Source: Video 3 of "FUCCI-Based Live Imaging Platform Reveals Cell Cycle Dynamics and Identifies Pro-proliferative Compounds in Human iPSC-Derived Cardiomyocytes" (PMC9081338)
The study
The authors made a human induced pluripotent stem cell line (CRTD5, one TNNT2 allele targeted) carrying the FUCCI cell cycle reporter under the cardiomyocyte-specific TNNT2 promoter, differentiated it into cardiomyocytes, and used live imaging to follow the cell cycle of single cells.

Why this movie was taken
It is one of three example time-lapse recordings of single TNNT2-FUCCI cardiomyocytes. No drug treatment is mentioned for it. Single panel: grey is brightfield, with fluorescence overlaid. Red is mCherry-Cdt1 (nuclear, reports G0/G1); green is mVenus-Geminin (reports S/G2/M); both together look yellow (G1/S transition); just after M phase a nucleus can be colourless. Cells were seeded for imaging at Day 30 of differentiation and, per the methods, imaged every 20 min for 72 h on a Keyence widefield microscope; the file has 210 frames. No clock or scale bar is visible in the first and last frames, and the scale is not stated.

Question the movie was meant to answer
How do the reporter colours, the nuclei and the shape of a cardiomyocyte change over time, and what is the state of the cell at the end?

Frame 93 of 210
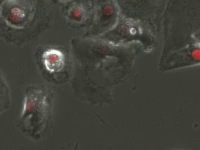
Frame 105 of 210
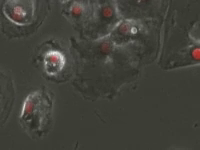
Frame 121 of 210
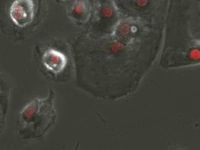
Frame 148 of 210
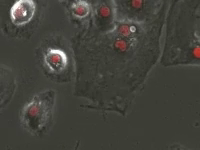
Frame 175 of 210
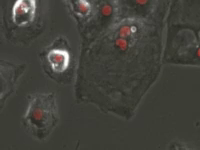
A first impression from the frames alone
Sister nuclei reunite slowly and one-sidedly, at an off-centre site. Seen: the nuclei start more than two nuclear diameters apart. The lower nucleus makes most of the early journey (105-148), while the upper one stays near the ring-shaped body. The approach then slows, contact comes at about 174, and both later shift together. The meeting place is in the upper part of the sheet, next to the neighbours, so the lower nucleus moves away from the broad cytoplasm it first occupied. Inference: simple centring in a shared cell predicts a move into the sheet, so mutual attraction, an anchored upper nucleus or rearward nuclear positioning fits better. Nuclei are known to gather through microtubules in other multinucleate cells, but a course of more than a day, long after the ridge has faded, suggests that a barrier or weak coupling is lost only gradually. A separate daughter with its nucleus pushed against the contact is the main rival.

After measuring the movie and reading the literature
Sister nuclei drift back together over a day
In the one heart muscle cell followed here, whose division apparently failed, the two nuclei took more than a day to come back together, the lower one moving first and the upper one later, not far from the off-centre place where the single nucleus had sat before.

This is one cell (1 of 1 binucleating mitosis that could be followed), without membrane or microtubule label; cause and mechanism are untested.

A cardiomyocyte rounded up, divided its chromosomes at about frame 72, and was split by a bright ridge with one nucleus on each side. The first reader reported that the nuclei then reunited slowly, one-sidedly and off centre. The pixels bear out the main facts. Separation is 30.6 px at frame 95, about three nuclear diameters, 15.1 at 148, 13.0 at 174 and 9.7 at 207, far above jitter of 0.2-0.3 px and drift of about 1 px. In frames 105-148 the lower nucleus closed 12.8 px and the upper 0.9. The red gap filled between about frames 172 and 194. At 20 min per frame, the approach to first contact took about 26 h.

Two parts need correction. First, the approach was not one-sided throughout: after frame 174 the upper nucleus closed 5.8 px, while the lower backed away 2.4 px. Second, the off-centre meeting place is not puzzling. Before mitosis the nucleus already sat 11 px above the hand-drawn cell centre, and the sheet then grew downward, from about 4,320 to 7,030 px. The argument that attraction or an anchor is needed is therefore weak. But a simple return to the old site is not shown either: the midpoint was 3.5 px from it at frame 95, 9.4 at 174 and 7.6 at 207, and the nuclei end more off-centre, relative to cell size, than the mother nucleus (0.28 against 0.17). The ring body is a poor landmark, since it moved about 11 px across division.

Is it one cell? The ridge fades by about 121-148, and one outline and one granular zone then surround both nuclei. The authors class this very cell as multinucleated. Three of three pairs thought not to share cytoplasm stay at 31-39 px, though one was measured for six frames only and one pair's kinship is inferred. A separate daughter remains possible, at about 15%.

The best reading is failed cytokinesis followed by nuclear repositioning, force unknown. A single exponential (time constant about 44 frames) fits to 1.0 px, so gradual loss of a barrier is allowed but not required.

The paper names binucleation but, in what I read, does not describe or plot the approach; its last still, at 40 h, shows the nuclei apart. The nearest paper opened, PMC11090133, shows late furrow regression in hepatocytes. I found no report of slow regathering, but Hesse 2018, on daughter-nucleus distance, was unread. A modest detail of a known kind.

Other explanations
1. Separate daughter, with nuclei pressed to or overlapping across a thin contact: about 15%. For: no membrane reporter, the upper outline is hard to draw, a ridge persisted for many hours. Against: the visible border is gone, the outline is common, and 1 of 1 measured pair of apposed separate cells keeps nuclei more than 31 px apart. 2. Drift of field or sheet: under 2%. Marks move about 1 px, while the nuclei close by 21 px. 3. Specific mutual attraction of the nuclei, beyond ordinary positioning: about 25%, untested. For: late on both shift yet stay in contact; the midpoint does not track the old site; 2 other cells keep touching nuclei. Against: the roles swap rather than both moving inward together. 4. Lasting membrane or cytoskeletal barrier that sets the slow course: possible, untested. For: speed falls with distance and a sideways slide occurs at frames 117-122 as the ridge fades. Against: a plain exponential approach with a time constant of about 44 frames fits (rms 1.0 px, against 2.1 px for a straight line), so no barrier step is needed; the slowest phase (148-174) comes after the ridge has faded. 5. Apparent contact from overlap or blur in a widefield projection: affects the contact frame, not the approach.

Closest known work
Nearest opened: PMC11090133 (opened, passages): human hepatocyte organoids, live imaging; furrow forms, regresses late and a binucleate cell results. Same: binucleation after a furrow or border that later goes. Differs: cell type, and no later travel of the nuclei in the passages read. What is left as new: only the timed, two-stage regathering track in one human cardiomyocyte. PMC9081338 (source, opened, passages): same cell called binucleate; no nuclear tracking. PMC4910772 (opened, passages): fibre-blocked cytokinesis, border disappears and a binucleate cell forms; no slow approach in the passages. PMC8880351 (opened; only the abstract passage was returned): hiPSC-cardiomyocytes give mononuclear daughters or binuclear progeny; nuclear spacing not seen. PMC4300151, PMC5567176, PMC13761616 (opened, passages): binucleation or the TNNT2-FUCCI reporter, nothing on approach. PMC7725499, PMC7349303 (not opened, abstracts only): nuclear-envelope microtubule organising centre in cardiomyocytes, a possible motor. PMC6013246 (not opened, abstract only): microtubule forces place muscle nuclei, there spreading them apart. Hesse et al. 2018 on midbody position and distance between daughter nuclei in cardiomyocytes appears in a reference list; not found by search and unread, so it may already contain this.

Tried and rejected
First tracker failed on an empty cluster and was replaced by a bounded two-centre tracker. Field drift and repeated frames rejected. Nuclear shape: solidity gave no clear change at the frame 117-122 slide, so the bean shape rests on the eye alone. Looked for a second binucleating mitosis at the upper left of Movie 2; the cell left a single visible nucleus and could not be resolved. 'Mother site is exactly restored' rejected: the midpoint ends 8 px away and was closer at the start. 'One-sided throughout' rejected. Ring body as a fixed landmark rejected. Searches on binucleation, nuclear positioning, furrow regression and nuclear clustering gave no matching report in titles and abstracts.

